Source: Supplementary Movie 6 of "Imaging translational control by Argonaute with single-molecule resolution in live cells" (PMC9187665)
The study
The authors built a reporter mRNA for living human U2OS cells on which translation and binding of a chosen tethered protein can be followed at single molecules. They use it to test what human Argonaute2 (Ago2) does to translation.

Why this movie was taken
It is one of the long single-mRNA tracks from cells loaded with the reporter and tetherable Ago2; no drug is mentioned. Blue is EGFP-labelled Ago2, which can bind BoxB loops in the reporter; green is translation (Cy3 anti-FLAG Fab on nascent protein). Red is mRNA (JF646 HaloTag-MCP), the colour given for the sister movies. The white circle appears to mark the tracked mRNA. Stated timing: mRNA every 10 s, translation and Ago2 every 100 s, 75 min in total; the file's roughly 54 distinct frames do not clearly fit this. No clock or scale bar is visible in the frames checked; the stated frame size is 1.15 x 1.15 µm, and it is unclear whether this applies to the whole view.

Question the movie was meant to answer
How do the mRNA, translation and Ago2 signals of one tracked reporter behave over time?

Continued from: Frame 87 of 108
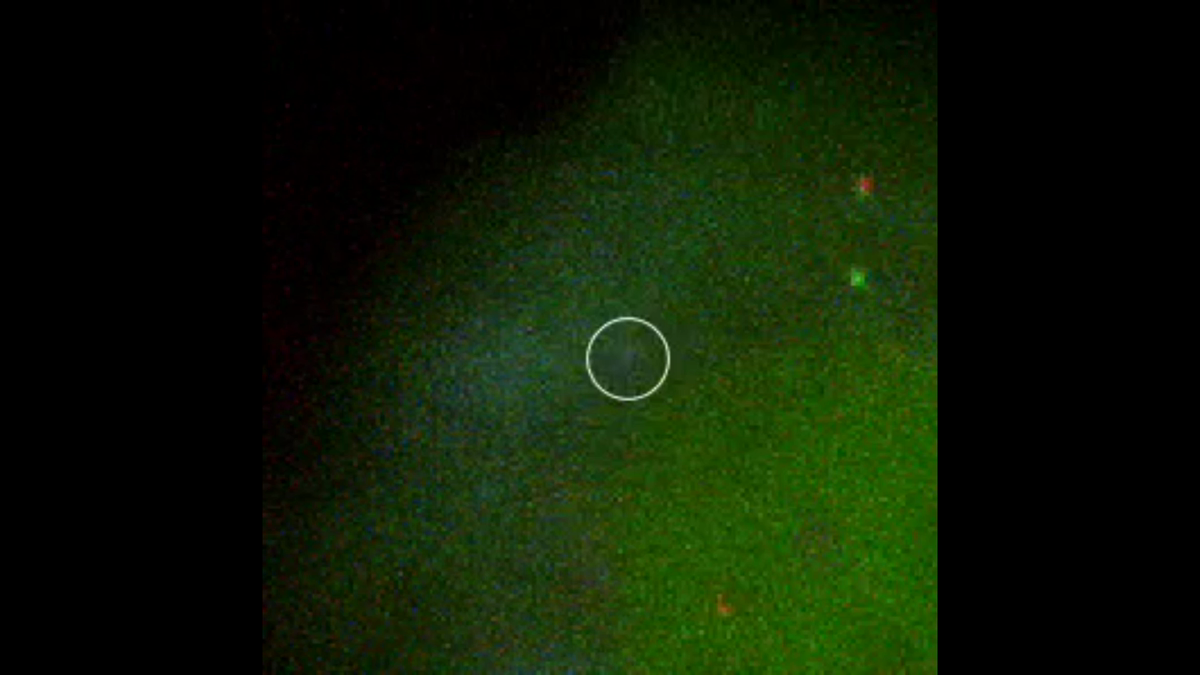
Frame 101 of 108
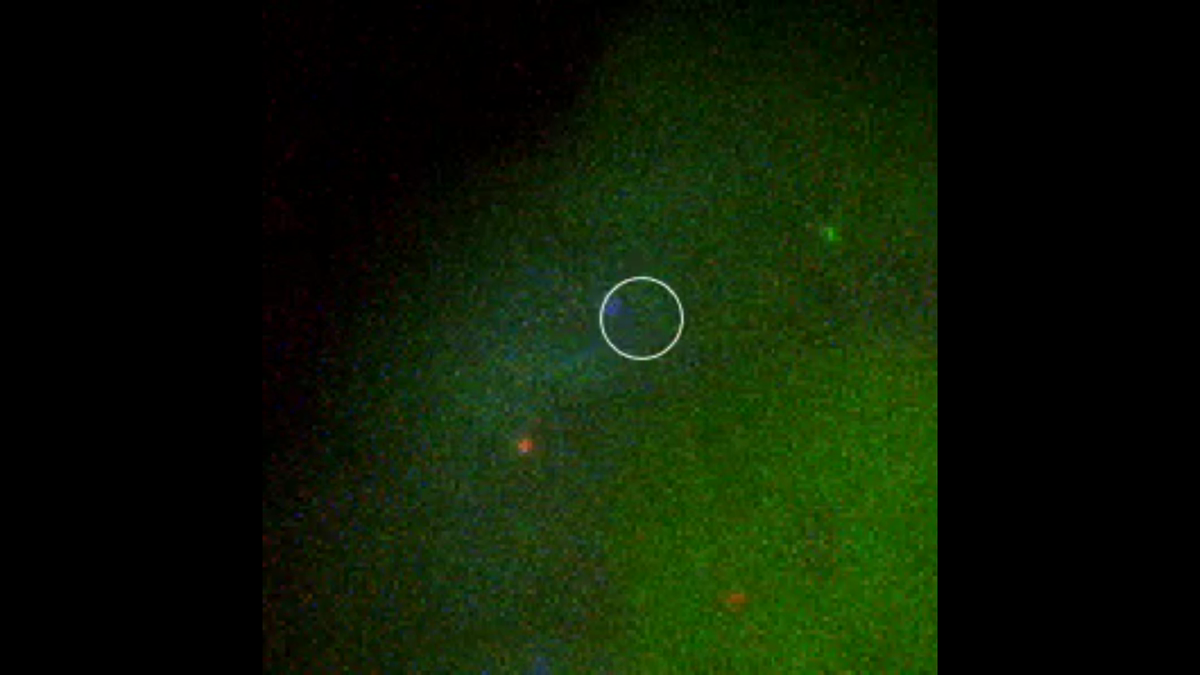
The tracked Ago2-bearing RNA had not been lost: MCP and EGFP-Ago2 reappear together early in the interval, so the earlier disappearance was probably defocus or flicker. It stays translationally silent and keeps a compact Ago2 focus, but its MCP signal becomes weak and hardly detectable. Free Ago2 would diffuse too fast to form a lasting spot, so it is probably still on RNA whose MCP is bleached, sparsely bound or lost with part of the transcript.

The other mRNA, carrying MCP, slight Fab and faint Ago2, crosses the cytoplasm in large steps and meets this particle. For one view the circle holds bright MCP, a clear Fab focus and two Ago2 foci about half a micrometre apart, as expected if two molecules lie side by side. In the next view they have parted: MCP, Fab and weaker Ago2 sit in the circle, with the stronger Ago2 focus left just outside. This is therefore more likely a chance encounter, with the track jumping to the passing mRNA, than the reporter shedding Ago2 and resuming translation. In the last view, Ago2 is back at the circle's edge and a bright MCP spot lies well beyond it, probably the same mRNA having moved on, though that larger step leaves its identity uncertain.

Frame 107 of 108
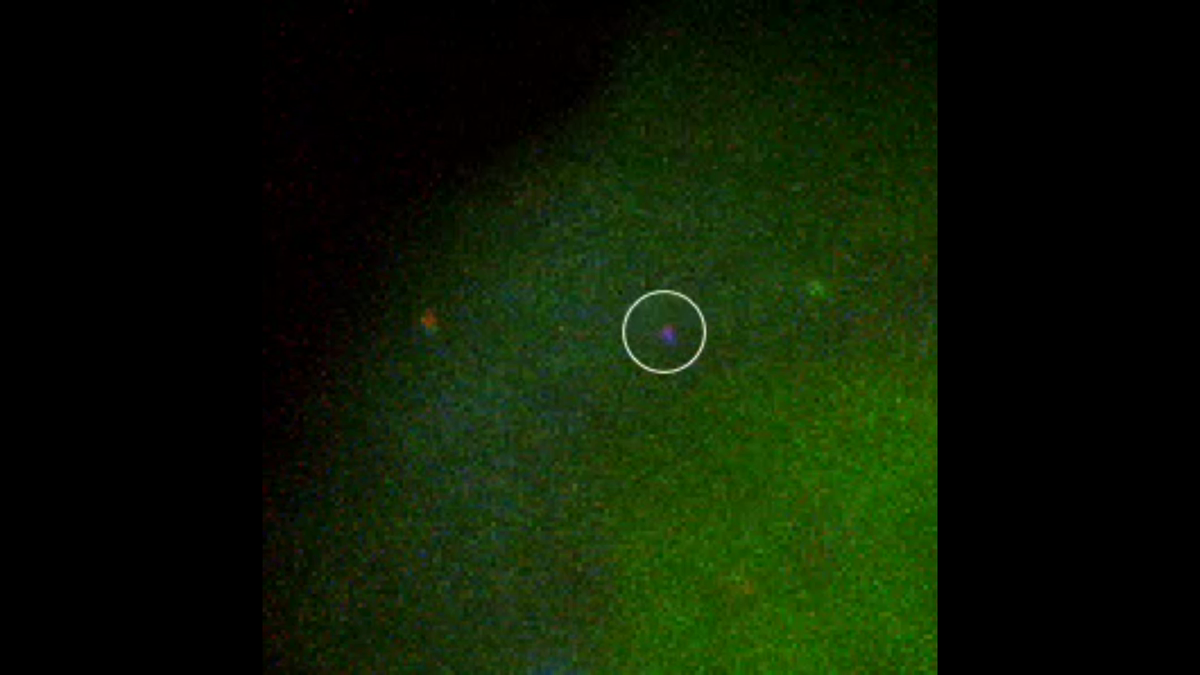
The tracked RNA ends the movie still carrying MCP and Ago2 and translationally silent. Its MCP signal returns beside EGFP-Ago2, so the fading in the last note was probably defocus or MCP exchange, not permanent loss of the MCP-tagged part of the RNA. Ago2 brightens, dims while MCP stays visible, then recovers as the pair moves slightly deeper into the cell; this could be brief unbinding and rebinding at the BoxB loops, but fluctuation is as likely. No Fab focus returns. That fits a lasting block to initiation, but equally a remnant that lost its coding region when the Fab signal parted from it, since MCP and Ago2 report only the 3′ arrays. One molecule cannot show that Ago2 caused the silence.

The passing mRNA moves toward the cell margin with modest Fab throughout and Ago2 that is clear for two views, before ending as mostly MCP with slight Fab. Ribosomes and Ago2 may thus share this molecule too. Its separate path supports it being a different molecule. The second mRNA in the Fab-rich region nearly fades out at the end, through defocus, bleaching or decay. The separate Fab focus dims somewhat but persists, so Fab detection still works.

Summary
In a living U2OS cell, HaloTag-MCP marks reporter mRNAs, anti-FLAG Fab marks nascent protein, and EGFP-Ago2 can dock on the reporter's BoxB loops without a guide RNA. I give frame numbers; the minutes are rough and assume the stated 75 min spans the file's 54 distinct views. Distances assume a 0.13 µm camera pixel, so the view is about 20 µm wide; the stated 1.15 µm cannot be right, because single spots would be far below the diffraction limit. At frame 1 the tracked mRNA already carried Ago2 and a faint Fab focus. Fab rose until frame 17 (about 11 min) and then held a fluctuating plateau, with Ago2 bound, to frame 45 (31 min). Between frames 45 and 47 Fab dropped to background in one step while MCP and Ago2 stayed, and a separate Fab focus of similar brightness appeared about 4 µm away. Fab did not convincingly return. Around frame 87 (60 min) the RNA was lost, then an MCP-Ago2 pair reappeared, met a passing mRNA carrying Fab and Ago2 at frame 97, and was present at frame 107. The gap and encounter leave its identity somewhat uncertain.

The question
Largely answered as a sequence, not as a cause. MCP and Ago2 travel together through most of the track, so binding is likely. Fab and Ago2 coexist for about 30 min, then Fab leaves abruptly. This matches the authors' description of a rare splitting event, in which an Ago2-tethered mRNA loses its translation signal; the sister Movie 4 loses Fab over many views instead. The parting fell between exposures. Ago2 was present from the start, no Ago2-free period was seen, and another mRNA also lost Fab without visible Ago2, so Ago2 is not shown to have caused it.

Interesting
1. Fab left in one step as a separate Fab focus appeared. Cleavage between the coding region and the BoxB and MS2 arrays would put ribosomes on a 5′ fragment and leave MCP and Ago2 on the 3′ part; two clustered reporters separating, or run-off plus a chance arrival, are alternatives. I am fairly confident of a split, unsure of the mechanism. Image all channels faster, label both RNA ends, and test slicing-dead Ago2.

2. Fab rose and stayed up while Ago2 was bound, so docking alone did not silence this mRNA quickly. Silencing may need slow recruitment of TNRC6 or CCR4-NOT. Confidence is moderate for coexistence, low for the reason. Align many tracks to Ago2 arrival and tether Ago2 that cannot bind TNRC6.

3. The separate Fab focus lasted about 40 min, longer than the 2–10 min needed to clear a KDM5B reporter at 3–13 amino acids per second (PMC6816579). It may keep translating, hold stalled ribosomes, or be an aggregate. Puromycin should disperse nascent chains but spare an aggregate; FISH would reveal RNA. The silent MCP-Ago2 particle lasted as long, but that does not show the transcript is whole.

